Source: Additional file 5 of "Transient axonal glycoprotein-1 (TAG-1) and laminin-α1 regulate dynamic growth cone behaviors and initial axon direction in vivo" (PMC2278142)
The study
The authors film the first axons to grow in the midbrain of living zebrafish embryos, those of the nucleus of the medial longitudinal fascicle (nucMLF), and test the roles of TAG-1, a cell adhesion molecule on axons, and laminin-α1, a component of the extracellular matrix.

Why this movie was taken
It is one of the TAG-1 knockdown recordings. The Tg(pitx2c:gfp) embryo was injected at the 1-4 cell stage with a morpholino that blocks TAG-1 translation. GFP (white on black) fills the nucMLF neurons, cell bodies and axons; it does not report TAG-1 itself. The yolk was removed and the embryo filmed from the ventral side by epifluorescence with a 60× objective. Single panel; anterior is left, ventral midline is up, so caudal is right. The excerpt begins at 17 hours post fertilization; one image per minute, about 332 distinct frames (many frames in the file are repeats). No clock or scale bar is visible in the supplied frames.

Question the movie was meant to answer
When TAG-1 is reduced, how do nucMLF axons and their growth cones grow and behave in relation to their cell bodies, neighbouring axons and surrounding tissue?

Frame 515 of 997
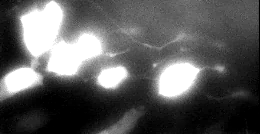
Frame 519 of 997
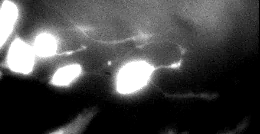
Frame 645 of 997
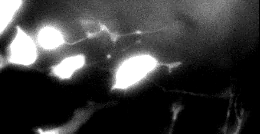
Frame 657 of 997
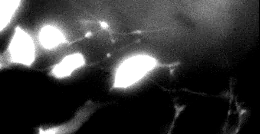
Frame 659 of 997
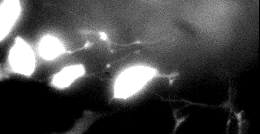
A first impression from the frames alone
The lacy sheet may be the growth cone of a rostral-cluster axon that grew laterally instead of caudally. Seen: the cluster puts out a short stalk by 398-427. The stalk has a bulbous end beside the lateral neuron at 483-515. From 711 a thin straight thread runs laterally from the cluster's point, with a small spread tip near its end at 767-796. The sheet then opens at the end of this path (824-935) and collapses to a tuft with the strand still leading to it (995). Inference: these may be one axon's history, giving an owner my notes did not consider (I suggested the lateral, bean-shaped or round neuron). If so, a neuron in this knockdown embryo sent its axon about 90 degrees off the normal caudal course, and its growth cone enlarged only after leaving the somata. Growth cones are known to spread at choice points or on new substrates. The cluster left the view between about 519 and 709, so continuity is not proven.

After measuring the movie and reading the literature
Two nerve fibres meet at one lacy tip
In one embryo with reduced TAG-1, a lacy spread of nerve membrane is reached by two fibres, one from the front cell cluster and one apparently from a neuron that had withdrawn its first fibre; the paper credits only the second, and the movie cannot fully say which made it.

What cannot be shown comes first: no single fibre can be followed without a break into the lacy sheet, because the somata are saturated, there is one focal plane, and the cluster's edge is out of view from about 519 to 709.

The first reader's parts are mostly real. The rostral cluster makes a small spur at 389-427 and a column reaching the lateral neuron by 515. From 711 a thin thread follows that course, with a small spread tip at 761-771, and from about 809 it is a loop of two strands. A sheet opens at 863-935 and narrows to a tuft by 997. A complete left strand into the sheet's position is found in 0 of 18 distinct frames before 863, 12 of 14 at 863-904 and 30 of 31 afterwards. That timing suits the first reader.

The reader missed a second strand, from the round neuron's base to the same tuft: complete in 28 of 31 distinct frames at 905-997, while a parallel control line gave 0 of 63 over the whole interval. Before about 941 the bean soma's edge lies on this line, so only later frames are clean. A simpler row test found this strand in just 2 of 39 frames, an unfavourable result I attribute to its lying on glare.

I earlier argued that the sheet began as a separate spot away from the thread. Halo correction shows most of that early spot was glare, and I withdraw it; only at 863-867 is the sheet brightest away from the thread's end. A bump at 753-773 may be the bean soma's and no longer counts as the round neuron's new process.

The paper shows this event. Its Fig 5a arrows the round neuron's retracting neurite at 3:40 and 3:59 and this tuft at 6:07; the text calls it, in one case, what appeared to be a new axon from the opposite side. The movie agrees that the first neurite is lost, by about 773. Lateral exits are counted too: 23% of 49 axons.

I keep one claim firmly: in this 1 event in 1 embryo, at least two processes end in the tuft (about 85%). On ownership I lean to the round neuron (about 60%), then both (18%), the cluster alone (15%) and another cell (7%). The same event was in 0 of 5 other movies sampled. What is left as new is a caution about the published polarity switch. Cause, and any role of TAG-1 in this event, are untested. Two-colour sparse labelling or a z-stack would decide.

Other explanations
(a) Sheet wholly the cluster axon's growth cone: about 15%. For: thread present in sampled frames from 711, material at its end at 809-861, left strand complete from 863. Against: the round neuron's strand also ends there, the sheet at 863-867 is brightest away from the thread's end, and the authors assign it elsewhere.
(b) Both neurons contribute substantial membrane: about 18%. For: two strands converge. Against: nothing decisive; brightness in one blurred plane cannot divide the sheet.
(c) Bean-shaped, lateral or small caudal neuron: about 7%. For: sheet first seen at the bean's lateral tip; faint bridge from the small soma at 915-923; the 753-773 bump may be the bean's. Against: the two persistent strands run to other cells.
(d) Focus, splice or saturation artefact: below 1% for the sheet itself; it is in the published figure and persists across distinct frames. Saturation did create my false early nub.

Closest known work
Nearest, opened: PMC2278142 (source): same embryo and tuft, given to a neuron that switched polarity; lateral misgrowth as a class is counted. Left as new: only that a second process, from the rostral cluster, also ends in the tuft, which makes the single-owner assignment less secure. Opened (passages): PMC1636330, zebrafish retinal ganglion cells retract an apical process while the axon grows from the opposite pole, inverted in nok mutants; different cell and cause. Abstract only: PMC8248161 (growth cones at the spinal midline), PMC5478281 (axon zippering in culture), PMC4118263 (mouse MLF, Netrin and Slit).

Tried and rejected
Two-foci argument at 837-861: withdrawn after halo correction. Edge profile to time a hidden process: no advance seen, weakened by saturation. Row-wise rise test for the right strand: 2 of 39 frames, against left-strand prominence in 32 of 39; it needs a dip that a strand lying on soma glare need not give, so I replaced it by the ridge test, but the first result stands as unfavourable. Row test for a separate round-neuron process at 711-807: positive in all 33 frames, so not discriminating. Spur-to-thread tracing: impossible across the out-of-view interval. Matching the 6:07 panel to a frame and dividing sheet brightness: not possible.

